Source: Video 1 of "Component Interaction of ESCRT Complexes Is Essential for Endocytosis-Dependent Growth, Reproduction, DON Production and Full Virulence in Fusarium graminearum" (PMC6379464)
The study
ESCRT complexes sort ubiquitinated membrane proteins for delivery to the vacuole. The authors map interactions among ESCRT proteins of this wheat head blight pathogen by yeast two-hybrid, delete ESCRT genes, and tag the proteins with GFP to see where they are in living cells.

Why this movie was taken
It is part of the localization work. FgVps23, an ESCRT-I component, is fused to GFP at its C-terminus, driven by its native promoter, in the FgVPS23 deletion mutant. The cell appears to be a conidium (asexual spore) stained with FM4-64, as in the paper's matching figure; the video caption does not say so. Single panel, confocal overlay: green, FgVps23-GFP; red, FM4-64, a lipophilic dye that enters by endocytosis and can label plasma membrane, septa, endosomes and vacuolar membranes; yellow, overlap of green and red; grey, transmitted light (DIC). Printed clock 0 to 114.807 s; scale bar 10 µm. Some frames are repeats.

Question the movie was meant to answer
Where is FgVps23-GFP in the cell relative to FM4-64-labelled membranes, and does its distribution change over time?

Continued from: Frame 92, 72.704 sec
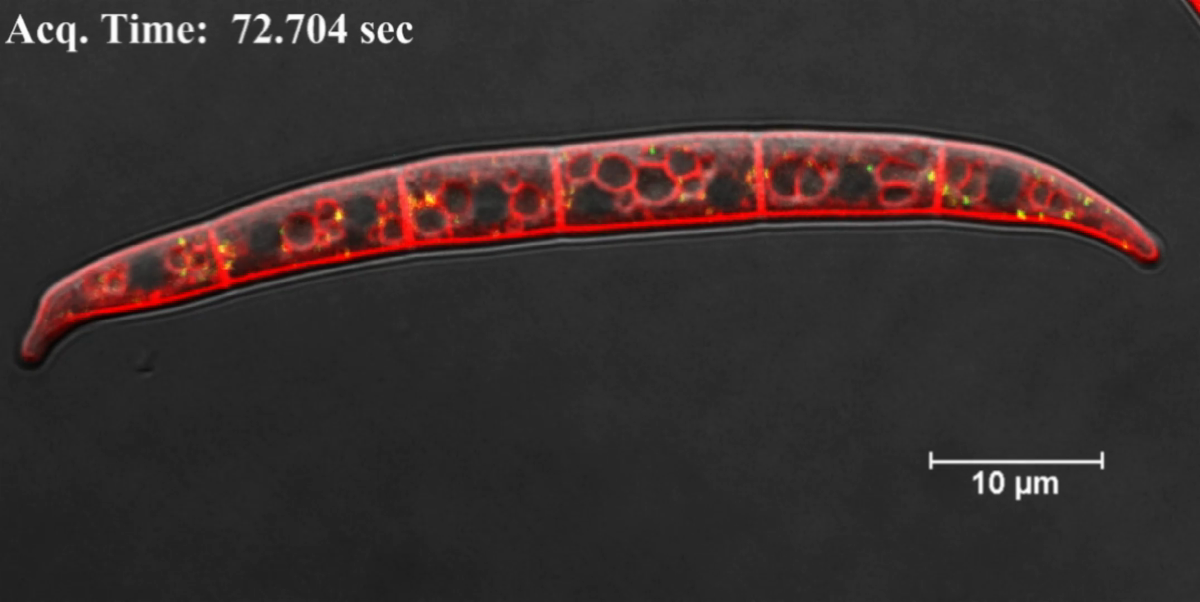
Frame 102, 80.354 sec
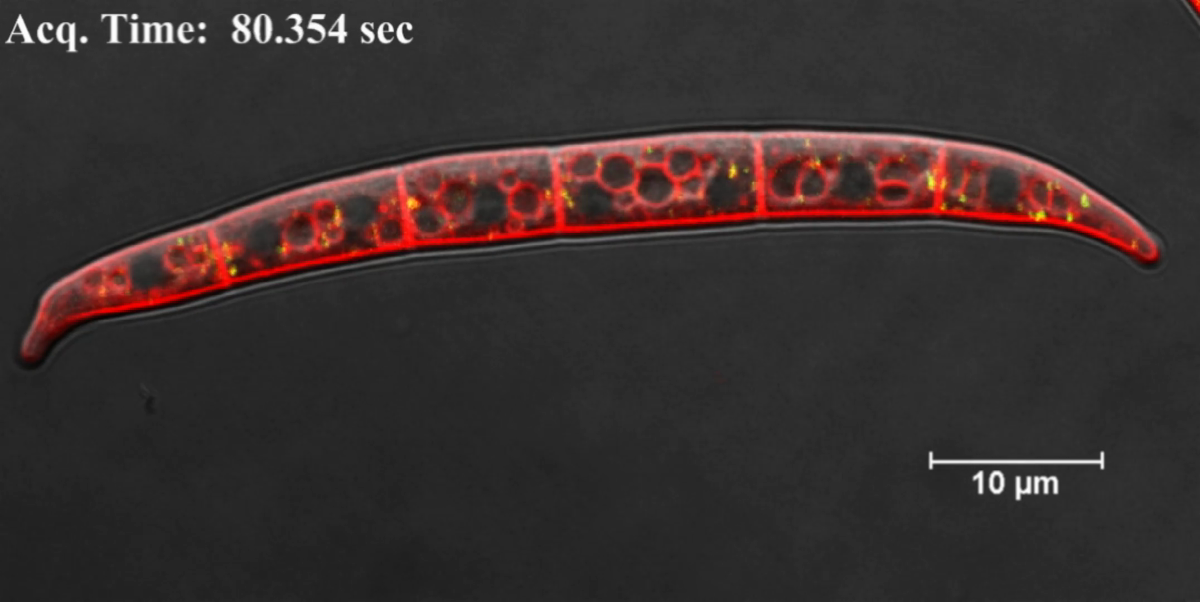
FgVps23 endosomes in the third compartment break up and then regather closer to the septum. The bright cluster against the nearest vacuole loosens into small puncta by 76.5 s. By 80.4 s a compact spot lies against the septum, with almost no signal on the second compartment's face. The spot could be the same endosomes crowding again about 1-2 µm away, or newcomers. A small vacuole profile is also clearer beside it, so vacuole movement or a slight focus change may contribute.

At the first septum, the second compartment's group thins, then a bright punctum appears near the septum's base. The fourth compartment's near-septum pocket refills at 76.5 s and stays filled, and a second group appears beside its far probable nucleus only at 80.4 s, while the fifth compartment's far-septum signal strengthens. These pockets thus still fill and empty separately.

The second compartment's vacuole-associated signal persists but spreads into several spots along the vacuole edge by 80.4 s. This suggests that several endosomes dock there, or that one cluster is loosening, rather than a single fixed endosome. It remains a local patch, with no whole-rim labelling.

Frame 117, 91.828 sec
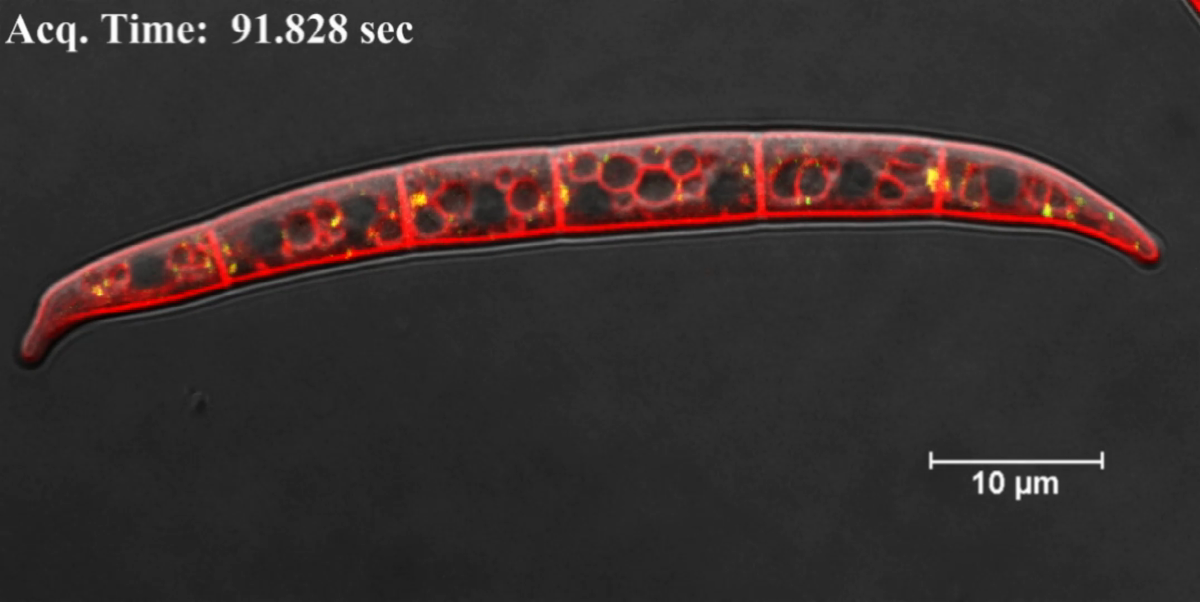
FgVps23 endosomes in the third compartment spread out and then crowd together again without leaving the septum-side pocket. The compact spot gives way by 84.2 s to scattered puncta between septum and nearest vacuoles, which become a large bright cluster by 88.0 s, still there at 91.8 s. Puncta also appear on the second compartment's side at 84.2 s and then weaken, so newcomers through the pore are possible, but local crowding would suffice.

The second compartment's vacuole-associated patch draws back into one dominant punctum by 84.2 s and holds it. This favours a docked cluster that loosens and tightens, although loss of neighbouring endosomes from focus would look similar.

The fifth compartment's far-septum group fades at 84.2 s, then rebuilds into a strong cluster by 91.8 s. A flattened vacuole beside it becomes more angular, through remodelling or a changed optical section. FgVps23 still stays punctate, without continuous signal on vacuole rims.

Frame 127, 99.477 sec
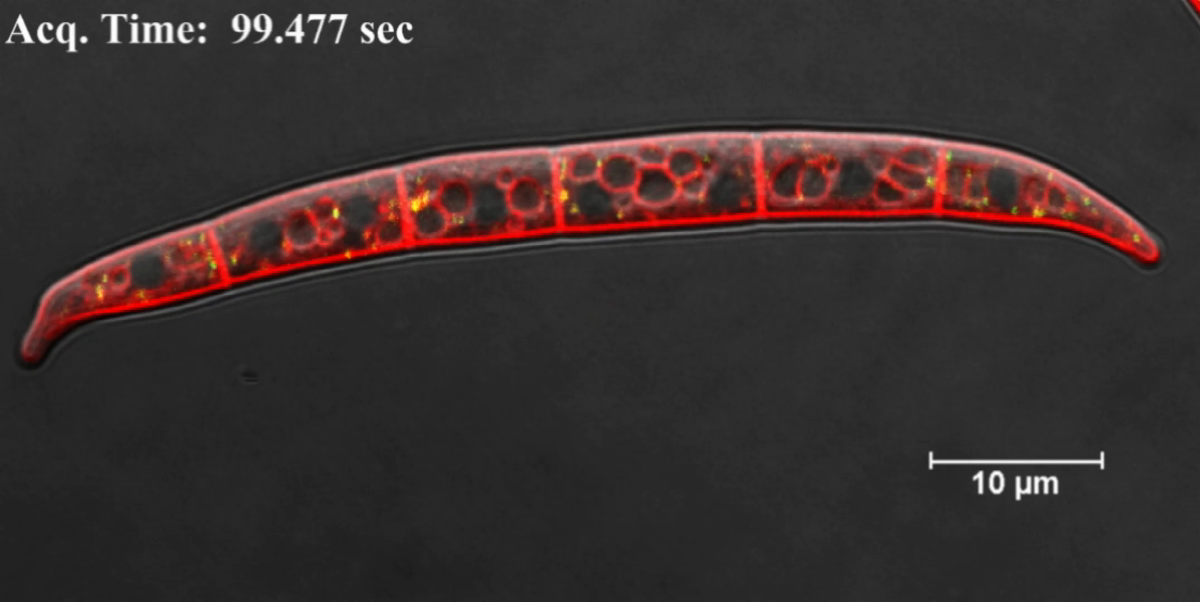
FgVps23 endosomes largely leave the fifth compartment's far-septum pocket within one scan: the strong cluster at 91.8 s is down to a small punctum, about a quarter of the signal, by 95.7 s, when bright puncta appear above the probable nucleus about 5 µm away. If these came from the cluster, they moved at roughly 1.3 µm/s, which would favour motor transport over diffusion, but the path is unseen and separate puncta coming into focus would look the same. Those puncta have gone by 99.5 s, while a small punctum remains at the septum.

In the fourth compartment, the near-septum cluster breaks into spots beside the probable nucleus, some mainly GFP, then puncta again line the septum. Motion between channel exposures could explain the brief mismatch with FM4-64.

The third compartment's cluster loosens into a row of puncta but stays in its pocket, its longest stay so far, so not every septal group is quickly dispersed. The second compartment's vacuole-associated punctum also persists, consistent with docking. FgVps23 still does not outline vacuole rims.

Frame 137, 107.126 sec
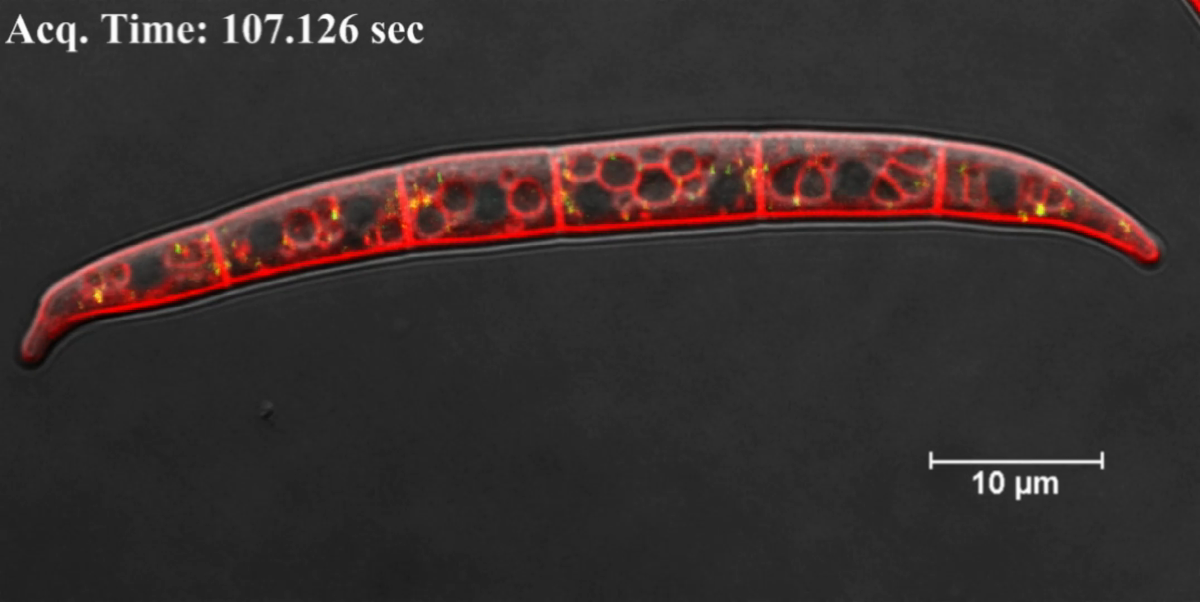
FgVps23 endosomes in the fourth compartment build up toward its far septum in two steps: puncta appear beside the far vacuoles and probable nucleus at 103.3 s, then others line the space between nucleus and septum by 107.1 s. If some advanced from one place to the other, they moved about 1-2 µm in one scan, roughly 0.4 µm/s, compatible with intermittent transport or diffusion. Two puncta remain beside the nucleus, however, so the whole group did not shift, and separate groups coming into focus could give the same order.

At the first septum, puncta gather on both faces at 103.3 s, then the second compartment's group spreads out, again without a visible crossing. The end compartment keeps a long-standing group between its middle vacuoles and the plasma membrane, which tightens into a compact, bright cluster by 107.1 s.

The third compartment's cluster shrinks into smaller puncta but has not emptied. Signal persists against the second compartment's vacuoles and beside a small vacuole in the first, suggesting docking there too. FgVps23 still does not outline vacuole rims.

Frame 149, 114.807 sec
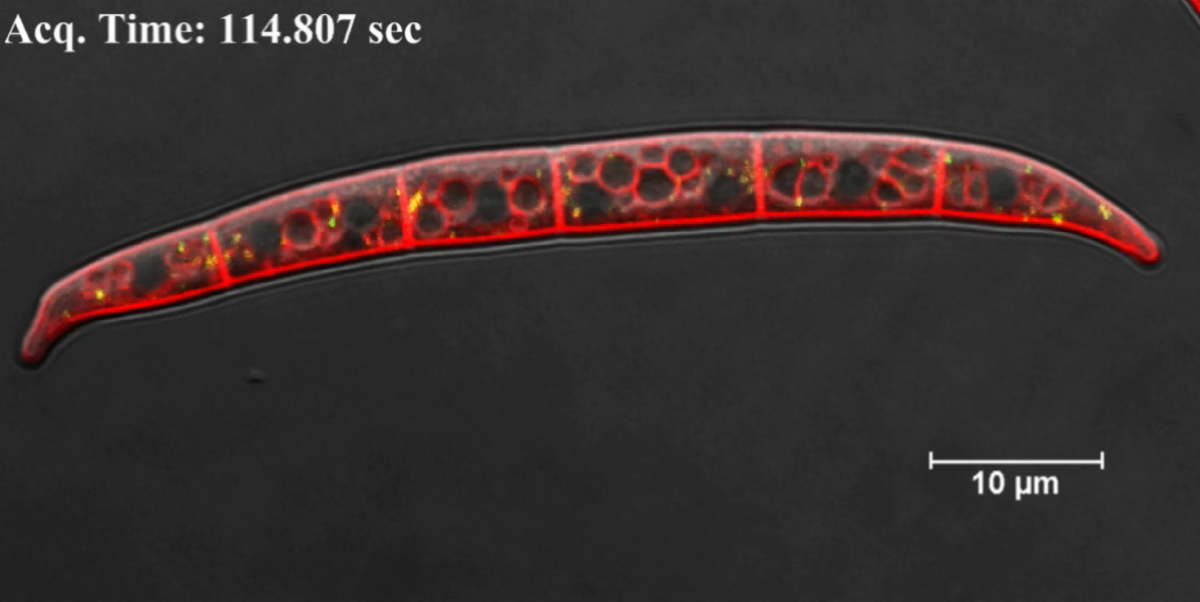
FgVps23 endosomes gather on both faces of the first septum and then spread out together. Puncta line each face by 111.0 s. By 114.8 s those in the second compartment lie about 1-1.5 µm away, while others in the first sit on its small vacuole and near mid-septum. Simultaneous loosening fits separate movement on each side better than one-way transfer, and again no crossing is caught.

The third compartment's shrunken cluster condenses again and stays, whereas the fourth compartment's near-septum group brightens and then mostly goes. The end compartment's compact cluster splits by 111.0 s, then a bright group sits on the plasma membrane about 1 µm nearer the spore tip and another appears beyond it. The second compartment's vacuole-associated signal persists, the best evidence for docking.

Over 115 s, FgVps23 thus keeps the same kinds of site, in puncta mostly overlapping FM4-64, while individual endosomes rearrange. Its punctate signal is about 1.4 times higher from 65 s on than before, in all six compartments, although FM4-64 fades by about 12%. More ESCRT-I may be on endosomes in this plane, but a slow focal change could contribute. FgVps23 never labels whole vacuole rims, which suggests ESCRT-I works mainly on endosomes; cargo sorting and the transport mechanism remain untested here.

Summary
This *F. graminearum* conidium has six compartments separated by septa, each with its own vacuoles. FM4-64 had already reached vacuole rims at 0 s, so endocytic delivery to the vacuole works in this strain. In yeast and animals, ESCRT-I acts on endosomes, helping to sort ubiquitinated cargo into intralumenal vesicles that the vacuole or lysosome degrades.

Throughout 0-114.8 s, FgVps23 stayed in puncta, probably endosomes, beside vacuoles, septa and the cell edge. Many of them rearranged between scans about 4 s apart. The third compartment's pocket beside its septum with the second gathered and dispersed puncta three times up to about 42 s, then held a changing cluster from about 69 s to the end. Other pockets filled and emptied out of step, such as the fourth compartment's near-septum pocket at 61-73 s, while the fifth's far-septum pocket rose to a peak at 91.8 s and fell to a quarter by 95.7 s. Signal in the second compartment stayed against its vacuoles in all 31 scans, consistent with docking. The larger vacuoles mostly held position.

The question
FgVps23-GFP is in puncta that mostly overlap FM4-64, often next to vacuoles and septa. About 77% lie on strongly stained membrane, against 37% when the spots are displaced by about 1 µm, so the association is not just crowding. The strip within about 1.75 µm of septa is 29% of the cell area but holds 44% of the punctate signal. A few puncta show mainly GFP, and FgVps23 never forms a continuous layer on vacuole rims or the plasma membrane. The kinds of site stay the same while individual puncta change place or brightness within seconds: compare 0, 26.8, 57.4, 80.4 and 114.8 s. Punctate signal is also about 1.4 times higher from 65 s on than before, although FM4-64 fades by about 12%.

The movie answers the general location and the presence of change clearly, but the rest only partly. Endosomal identity is inferred, because FM4-64 marks several membranes. Puncta at the cell edge could instead include plasma-membrane pH-signalling foci, to which Vps23 is recruited in *Aspergillus* [PMC5026065]. Scans 4 s apart in one plane cannot track individual puncta or separate transport from focal drift and ESCRT-I binding and release.

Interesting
First, septum-side pockets repeatedly gather FgVps23 puncta, as in the third compartment at 30-42 s and 69-115 s. They could be endosome stopping points or sites of exchange through the pore. I am fairly sure of the recurrence but unsure of exchange: no crossing was caught, and gains on one side of the septum between the second and third compartments only weakly match losses on the other, no better than chance could give. Fast volumetric imaging, photoconversion in one compartment and microtubule depolymerization would test this.

Second, signal lasting against the second compartment's vacuoles, within about 0.5 µm throughout, suggests docked late endosomes. Similar long-lived sites lie where two vacuoles meet in the fifth compartment and beneath the end compartment's middle vacuoles. In *Aspergillus*, the brighter, relatively static ESCRT-associated spots are likewise thought to be late endosomes, and the faint motile ones early endosomes [PMC2884189]. Confidence is moderate, because replacement by similar endosomes is possible. Co-imaging with FgRab7, photobleaching, and disrupting HOPS tethering could tell these apart.

Third, the rise in punctate FgVps23 occurs in all six compartments, so it may be a cell-wide response, perhaps more ESCRT-I recruited to endosomes during staining or illumination. Confidence is low, because this is one cell in one plane and a slow focal change could contribute. Z-stacks of many conidia, with and without dye and at lower laser power, would test it.

Fourth, the fourth compartment's closely packed vacuoles kept much the same arrangement for 115 s with no obvious fusion, whereas vacuole profiles in the fifth compartment changed shape. Vacuole remodelling may differ between compartments. Confidence is low, because a change of optical section could contribute. Time-lapse z-stacks with a vacuolar membrane marker, across many conidia, would show whether this is real and common.

